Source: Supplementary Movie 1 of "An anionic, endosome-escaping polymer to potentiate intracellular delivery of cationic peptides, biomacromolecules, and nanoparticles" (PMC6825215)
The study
The authors test poly(propylacrylic acid) (PPAA), an anionic, pH-responsive polymer, as a reagent for bringing positively charged peptides and other cargo into cultured cells. Polymer and cargo are either mixed beforehand (co-delivery) or given one after the other (sequential delivery).

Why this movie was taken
It is the co-delivery case, one of three confocal time-lapses that also cover sequential delivery and peptide alone. Primary human coronary artery vascular smooth muscle cells receive pre-complexed rhodamine-labelled PPAA (red, 2.5 µM) and Alexa-488-labelled YARA-MK2i, a peptide with a cationic cell-penetrating sequence (green, 10 µM). Overlap of red and green appears yellow. The blue channel is not explained in the movie description. Single merged view. Imaging starts just before treatment, described as one frame every 10 s for about an hour; the methods instead give two frames per minute and 5 µM polymer, so exact timing and dose are uncertain. No clock or scale bar is visible in the two frames examined.

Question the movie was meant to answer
When polymer and peptide are added together, where does each signal appear relative to the cells, and how does this change over time?

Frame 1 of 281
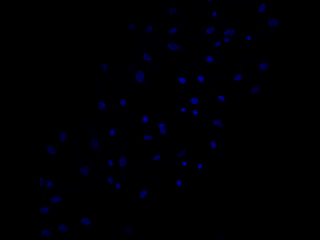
These are primary human vascular smooth muscle cells, the contractile cells of the coronary artery wall, imaged just before treatment. The unexplained channel probably reports a DNA dye: it marks about fifty separate, compact, oval bodies of nuclear shape, lying in a broad diagonal band. Cells probably continue on either side but out of the optical plane, because a blurred nuclear signal lies in one flank and the companion movies show a similar diagonal band; the sample is then tilted. The cytoplasm and plasma membrane are unlabelled, so cell edges must be guessed. Some nuclei are large and dim, as expected in flat, spread cells; others are small and bright, perhaps from rounded or stressed cells, though focus could contribute.

The peptide, YARA-MK2i, is designed to inhibit the stress kinase MK2 in the cytosol. In other work, cationic peptides like it bind anionic heparan sulfate at the cell surface and enter largely by endocytosis, where much stays trapped (PMC3816665). PPAA is anionic, so it pairs with the peptide by charge; as endosomes acidify, its carboxylates become protonated and it turns membrane-disruptive (PMC8525639). The experiment asks whether the pre-formed complexes stick to the cells, enter them or stay outside, and whether the two partners remain together.

For now the cells are at baseline: neither Alexa-488 peptide nor rhodamine-PPAA is appreciably detectable on or between them, so strong later signal should come from the added complexes.

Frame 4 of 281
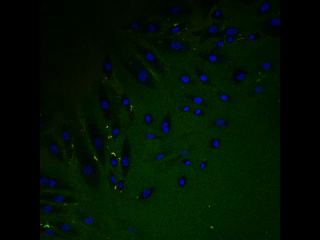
The complexes have now reached the cells, and the plasma membranes are keeping most of the cargo out. Alexa-488 peptide fills the surrounding fluid as a diffuse haze, against which many cells stand out as dark spindles or smaller, rounder bodies around their nuclei, at roughly two fifths of the surrounding signal. Their interiors have not visibly filled, so these membranes remain largely intact to the peptide. The small outlines may be rounded cells, or slices through cell tops where the tilted plane runs high.

Peptide and rhodamine-PPAA also coincide in bright clumps and streaks along cell margins and in the gaps between cells, so some cargo is still with its polymer. The polymer is probably what attaches: in the companion movies peptide alone gives the same haze without such deposits, while PPAA alone marks similar strands between cells. In other work, PPAA side chains are proposed to coat membranes by hydrophobic contact while the carboxylates hold cationic peptide there (PMC8525639). A few specks away from visible cells are particles held elsewhere or suspended.

This is the first image after addition, since the movie shows a new image only about every third frame, so it is early for much endocytosis and uptake is not evident. The haze is weakest over one corner, which is also dark in the companion movies; there the optical plane probably dips toward the glass.

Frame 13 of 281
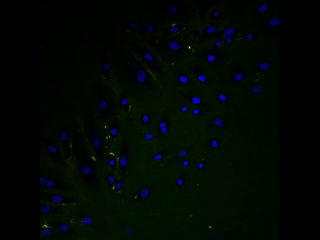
The fluid around the cells loses peptide signal while the cargo already bound stays put. The diffuse Alexa-488 haze falls to less than half its first level over three new images, but the clumps and streaks along cell margins keep their positions and much of their signal. The fall is similar in proportion from the dim corner to the open fluid, and the nuclei become slightly brighter rather than dimmer, so a shift of focus is unlikely. Bleaching should be minor because fresh fluid refills the imaged layer. Probably the added dose is mixing into the wider medium, with some peptide binding cells, plastic or polymer. The margin deposits do not visibly grow enough to account for the loss.

The cells look less like dark silhouettes only because the fluid has dimmed; their interiors have not filled, so uptake is still not evident. New particles continue to arrive: a peptide-rich one appears abruptly beside an upper cell and remains, while a few specks are mainly rhodamine-PPAA. The complexes therefore seem to vary in composition, and some polymer may carry little peptide.

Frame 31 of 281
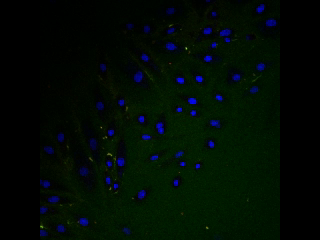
The smooth muscle cells still exclude the peptide, even as the fluid around them brightens again. After a low at frames 16 to 18, the Alexa-488 haze nearly doubles by frame 31 while cell bodies stay dark, so neither a filled cytosol nor a labelled nucleus suggests delivery. Slow mixing is the likeliest cause, returning peptide to the imaged layer. Upward focus drift fits poorly, because the haze does not spread into the dim corner but draws back slightly from it.

The nuclei also brighten together, many of them clearly. The same rise occurs in the companion movies with polymer first or peptide alone, so it probably reports continued loading of the DNA dye rather than a response to the complexes.

The peptide and PPAA remain together in most margin deposits, which keep their places beside the same cells, as expected for complexes held on surface or matrix.

One small nucleus near the upper edge goes the other way, fading by about frame 22 without recovering in this interval, though a dark body persists there. That cell may be dying or shifting out of focus; its neighbours are not affected.

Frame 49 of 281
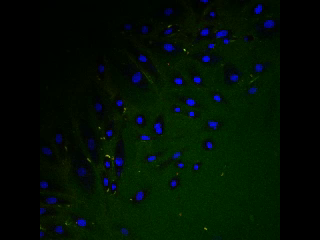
The smooth muscle cells continue to exclude the cargo while bound and suspended complexes behave differently around them. Alexa-488 peptide haze is almost 40% stronger than at frame 31, back to the level it had just after addition, yet cell bodies remain dark around their nuclei, so neither cytosolic release nor nuclear entry is visible. Small endosomal amounts could still escape detection at this magnification.

Peptide and PPAA remain together along the same cell margins, moving only with the slight shift shared by the whole culture, so these deposits are anchored, probably to membrane or matrix. By contrast, one peptide- and PPAA-containing particle travels steadily through the open fluid area toward the cells, slowing to less than half its earlier speed by frame 49, while a nearby particle stays put. The traveller is probably a suspended complex carried by fluid flow that is dying down; its smooth path argues against simple diffusion.

The dim nucleus near the upper edge is slightly clearer again, so my suggestion that its cell may be dying is weakened in favour of a focus change.

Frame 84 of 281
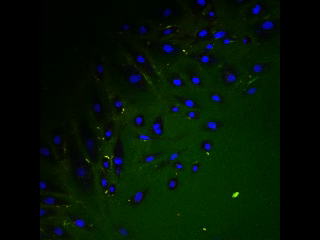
Some smooth muscle cells may now be starting to take up cargo by endocytosis. Faint peptide- and PPAA-containing specks gather around the nucleus of a broad, flat cell, mainly on the side facing its neighbours, and are clearer by frames 78 to 84 than at frame 49. Across the culture, the share of nuclei flanked by specks rises from about a third to over half, though margin deposits count in this. Vesicles clustering near the nucleus would fit, but complexes lying on the membrane above or below could look the same. At frames 82 to 84 a diffuse, PPAA-rich patch also appears beside the broad cell's nucleus, so part of its new signal may be a sheet on the cell rather than vesicles. The companion peptide-alone movie develops no comparable specks, so they depend on the polymer. The surrounding cytoplasm and the nuclei stay dark to peptide, without visible cytosolic release.

The travelling complex slows, reaches the edge of the cell group by about frame 67 and then stays beside a cell, probably held by its surface or matrix. A much larger aggregate with both labels appears in the open fluid area at frame 52, drifts and turns in a similar direction, and settles by about frame 61. Much polymer-bound cargo may thus be too bulky for easy uptake.

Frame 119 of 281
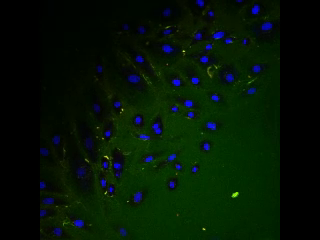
Several smooth muscle cells now change shape or position, and the cargo bound around them moves too. A long spindle cell holds its extended end through frame 97, then pulls it back by frame 100 and keeps shortening slowly, losing about a fifth of its length by frame 118; its nucleus shifts the opposite way, and a faint labelled strand becomes visible near the vacated tip. This fast shortening fits lost adhesion under actomyosin tension, though whether the complexes cause it is unknown. Another nucleus, near the upper edge, jumps sideways after frame 113, perhaps by similar recoil.

Beside the broad, flat cell, a curled, peptide- and PPAA-containing sheet emerges by frame 88, shifts outward and then slows. It probably peeled from the cell's surface or matrix. The specks around that nucleus neither fade nor grow appreciably as the sheet leaves, so the two are probably separate, which leaves the uptake reading open.

A captured particle, the earlier traveller, vanishes between frames 91 and 94, so its attachment was probably weak. Cell interiors still exclude diffuse peptide.

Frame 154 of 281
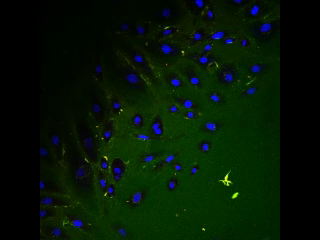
The spindle-shaped smooth muscle cell that shortened earlier now contracts a second time. Between frames 124 and 130 its remaining drawn-out end pulls in and the body becomes a smooth oval, then shrinks slowly; the labelled strand at its side shifts as its margin moves. Stepwise loss of adhesion under actomyosin tension fits. Its interior stays dark, so its membrane still excludes the peptide, which argues against gross membrane rupture.

Peptide- and PPAA-containing specks around the nucleus of the broad, flat cell about double in signal, although the sheet has moved away, so the uptake reading gains ground. A large spread spindle cell in the dimmer part of the field shows an even clearer ring: specks crowd its nucleus while the rest of its broad body has few, a pattern that fits vesicles gathering near the nucleus better than random surface binding. Surface complexes remain possible. No cytosol or nucleus fills with peptide.

Outside, a branched aggregate enters the open fluid area at frame 136, blurred, then is sharp by frame 139 and drifts slowly toward the cells. From about frame 121 a smaller complex drifts to a small cell's margin and slows there. Much cargo thus remains in particles too large for ordinary endocytosis.

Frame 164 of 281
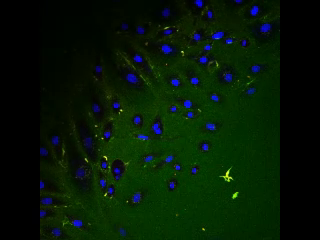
The smooth muscle cells continue to hold peptide and PPAA as discrete deposits, with no visible spread into the cytosol. Specks still surround the nucleus of the broad, flat cell, the large spindle cell and several others through frame 164. This persistence fits cargo retained in endosomes, without ruling out complexes on the membrane. From about frame 160 the haze creeps toward the dim corner, so the optical plane is drifting and small gains in sharpness cannot be read as uptake. Nuclei and cell bodies remain dark to diffuse peptide, and the contracted oval cell keeps its dark interior while shrinking slightly.

Outside, attachment differs between complexes. The small complex that drifted in earlier trails as a strand from a small cell's margin at frame 157 and is a shorter, differently angled rod by frame 160, while the nucleus beside it barely moves. Probably one attachment gave way and it pivoted, though the focus drift could contribute; there is no sign that the cell engulfed it. The branched aggregate tilts and shifts slowly across the open fluid area while its compact neighbour stays in place, so it is probably only loosely settled and being moved by fluid. Peptide and PPAA still coincide in it, so their association survives this motion.

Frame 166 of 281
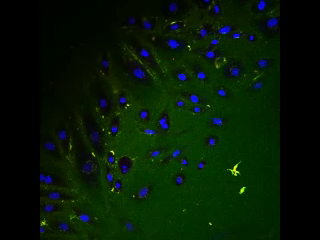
The smooth muscle cells have not migrated: nuclei, margin deposits and even the aggregates in the open fluid area all jump together between frames 165 and 166, which means the dish or stage moved. The labelled clump and extra nuclei at the left edge simply came into view, so they are not new binding. The haze also lies further into the dim corner than at frame 154, so the optical plane now cuts the tilted sample at a different height.

Within that shared jump, the contracted cell becomes rounder, its outline loses about a sixth of its area, its two nuclear bodies lie closer together and the strand beside it dims. It may be rounding further as its remaining adhesions yield, but part of this step is probably the refocus, which slices it at another height. The curled peptide- and PPAA-containing sheet also changes outline, so it either flexed or was refocused.

Specks still surround the broad, flat cell's nucleus in the same arrangement, so they travel with the cell rather than floating above it; this fits endosomes or firmly bound surface complexes. Cell interiors and nuclei still exclude diffuse peptide.

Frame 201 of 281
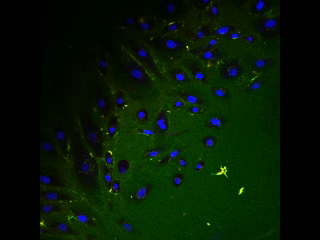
The smooth muscle cells still seem to hold cargo as small deposits rather than release it into the cytosol. Specks containing peptide and PPAA persist around the broad, flat cell's nucleus, and speck signal around nuclei across the culture rises by about a fifth, with more than four nuclei in five now flanked by some. This happens although the optical plane returned by frame 172 to near its earlier height, so it fits continued endosomal uptake better than focus, without excluding surface binding. Cytoplasm and nuclei still exclude diffuse peptide.

The rounded cell shrinks steadily, its dark outline losing about a third of its area, and its paired nuclear bodies blur into one dim patch while neighbouring nuclei stay bright. It may be dying or moving out of the focal plane; its dark interior still argues against gross membrane rupture.

The complex beside the small cell leaves it, passes its neighbours and reaches a spindle cell's tip by frame 201. The branched aggregate rotates and drifts more slowly in a similar direction, while its compact neighbour stays put. Slow fluid flow probably carries both, so capture at a cell margin can be reversible. The curled sheet folds by about frame 178 into a compact clump of both labels beside a neighbouring nucleus and stays there.

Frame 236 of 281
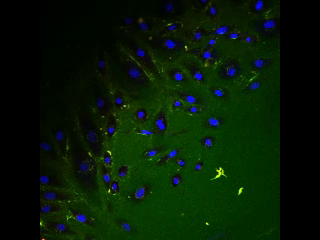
Several smooth muscle cells now hold more distinct cargo around their nuclei, most likely in endosomes. Specks, some mainly peptide and others overlapping PPAA, become slightly clearer beside the small cells in the middle of the group and stay around the broad, flat cell. Slow accumulation fits, though surface complexes or a small focus change could contribute. No cytosol or nucleus fills with peptide.

The rounded cell keeps losing area through frame 236, and specks become visible along its edge while its interior stays dark. Its nuclear signal becomes easier to see again at the end, which fits continued shrinkage or changing focus better than steady loss of the nucleus; death remains unproven.

The complex at the spindle cell's tip is gone by frame 207. From frame 219 a small, PPAA-rich particle, possibly the same one, approaches the neighbouring oval cell and reaches its margin by about frame 236. The branched aggregate also turns and drifts slowly toward the cells while its compact neighbour holds, consistent with continuing flow and weak attachment.

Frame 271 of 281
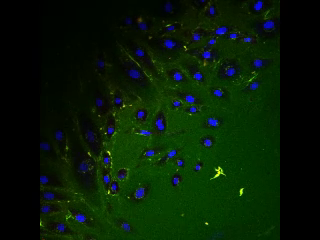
The smooth muscle cells go on gathering peptide and PPAA as small discrete deposits, more slowly than before. Specks around the broad, flat cell's nucleus brighten little if at all, but speck signal around nuclei across the culture still rises by about a tenth, more than the surrounding peptide haze does, so there is no clear plateau. Cytosol and nuclei stay dark to diffuse peptide. This fits cargo held in endosomes, though surface complexes remain possible. Any endosomal escape is too limited to show here.

Outside the cells, the particle at the oval cell's margin is no longer distinct by frame 240. By frame 248 a small PPAA-rich complex appears at the opposite side of that cell and moves slowly toward the deposit beside the next cell, in the general direction earlier particles took. It may be the same particle carried past the cell, which is a guess. Its two labels separate briefly at frame 265 but overlap again afterward, so this is probably movement between channel scans rather than peptide release.

The branched aggregate now holds its place, while its compact neighbour tilts and shifts slightly, so that neighbour was not as firmly fixed as I suggested. The rounded cell keeps shrinking, its outline losing a further quarter or more of its area while still excluding most peptide.

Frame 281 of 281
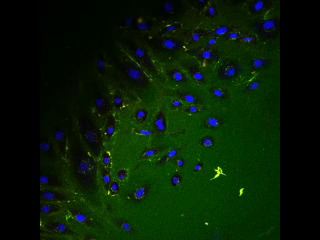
The smooth muscle cells end the movie with peptide and PPAA still held as small deposits. Specks keep their arrangement around the nuclei of the broad, flat cell and the large spindle cell and beside the small central cells, with at most a small further gain, while cytosol and nuclei stay much darker than the fluid. The rounded cell, now a small remnant of its former outline, still excludes most peptide. Both large aggregates and most margin deposits stay put, although the small PPAA-rich complex continues toward its neighbouring deposit and almost touches it, so slow motion has not quite ended.

The surrounding peptide haze is now at its strongest, so lack of external peptide cannot explain the limited visible filling. Cell bodies carry about half the surrounding signal, against about two fifths early on and throughout the companion peptide-alone movie; that small difference could be unresolved specks, out-of-focus light or a little diffuse entry. Probably the intact membrane blocks direct entry, much cargo is held in surface or matrix deposits and bulky aggregates, and the smaller share near nuclei sits in endosomes. PPAA should become membrane-disruptive as those acidify, but no burst into the cytosol is visible; small or later escape cannot be excluded. Overlapping labels in most deposits suggest that polymer and peptide largely remain together, though overlap at this resolution cannot prove binding.

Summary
Cationic peptide pairs with anionic PPAA, and the complexes meet smooth muscle cells whose membranes block direct entry. Times assume 10 s per frame, which is uncertain; a new image appears only about every third frame, near 30 s, which would reconcile the description with the methods. Before treatment (frame 1) only the nuclear-shaped signal is visible. By frame 4 (about 0.5 min) peptide fills the fluid, cell bodies stay dark, and both labels mark margins and gaps between cells, probably on membrane or matrix. The haze dips at frames 16-18, probably through mixing, then climbs to its maximum at the end. Nuclei brighten as well, as in the companion movies, probably through dye loading.

Perinuclear specks become suggestive by frames 78-84 (13-14 min), are clear by frame 154 (25 min) and flank most nuclei by frames 201-281 (33-47 min). They probably report endocytosis, and they keep accumulating slowly without a clear plateau. Large aggregates arrive outside at frames 52 and 136. One spindle cell retracts an end at frames 97-100, contracts again at frames 124-130, then rounds and shrinks to about a seventh of its outline. No cytosol or nucleus visibly fills with peptide.

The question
The movie answers this partly. Peptide appears first as diffuse extracellular haze, and peptide and PPAA together appear as deposits along cell margins and between cells (frames 4-31). Later, both also appear as specks around most nuclei (frames 84, 154, 201, 281), while large double-labelled aggregates remain outside (frames 142-281). Some particles are mainly one label, so overlap is common but not complete.

Location outside the cells and exclusion of most diffuse peptide are clear. Uptake is only probable, because one tilted optical view cannot separate endosomes from complexes on the membrane. Endosomal escape is not seen, but low-level release cannot be excluded. The companion movies sharpen this: peptide alone gives the haze without comparable deposits or specks, so both depend on PPAA; with polymer first, PPAA alone marks strands and spots around cells, and peptide added later appears along the same strands. PPAA thus seems to hold peptide at the cells, as proposed in other work (PMC8525639).

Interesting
1. One cell shortens abruptly in two steps (frames 97-100 and 124-130) and then shrinks to the end while excluding most peptide. This could mean lost adhesion under actomyosin tension, perhaps early death. The shape change is clear, though refocusing near frame 166 exaggerates one step; with one cell, a link to treatment is uncertain, and PPAA did not reduce viability in other work (PMC8525639). Test with untreated and polymer-only controls, myosin inhibition, and annexin V with a membrane-impermeant dye.

2. Perinuclear specks are most conspicuous in a large spread spindle cell and the broad, flat cell but fainter in many others (frames 154-281). In the spindle they crowd the nucleus and are sparse over the rest of the body, which favours vesicles. Uptake may depend on spreading or cell state. The difference is moderately sure, its cause unknown; the tilted plane may contribute. Test with z-stacks, endosome markers, and surface-label quenching or acid washing.

3. Labelled strands between cells keep their places through much of the movie, while some complexes attach and leave (frames 31-281; departures by frames 94 and 207). Matrix could act as a cargo reservoir or sink, with PPAA as the binding partner. Persistence is fairly sure; matrix identity is a guess. Test with fibronectin or collagen staining, cell-free matrix, and washout imaging.

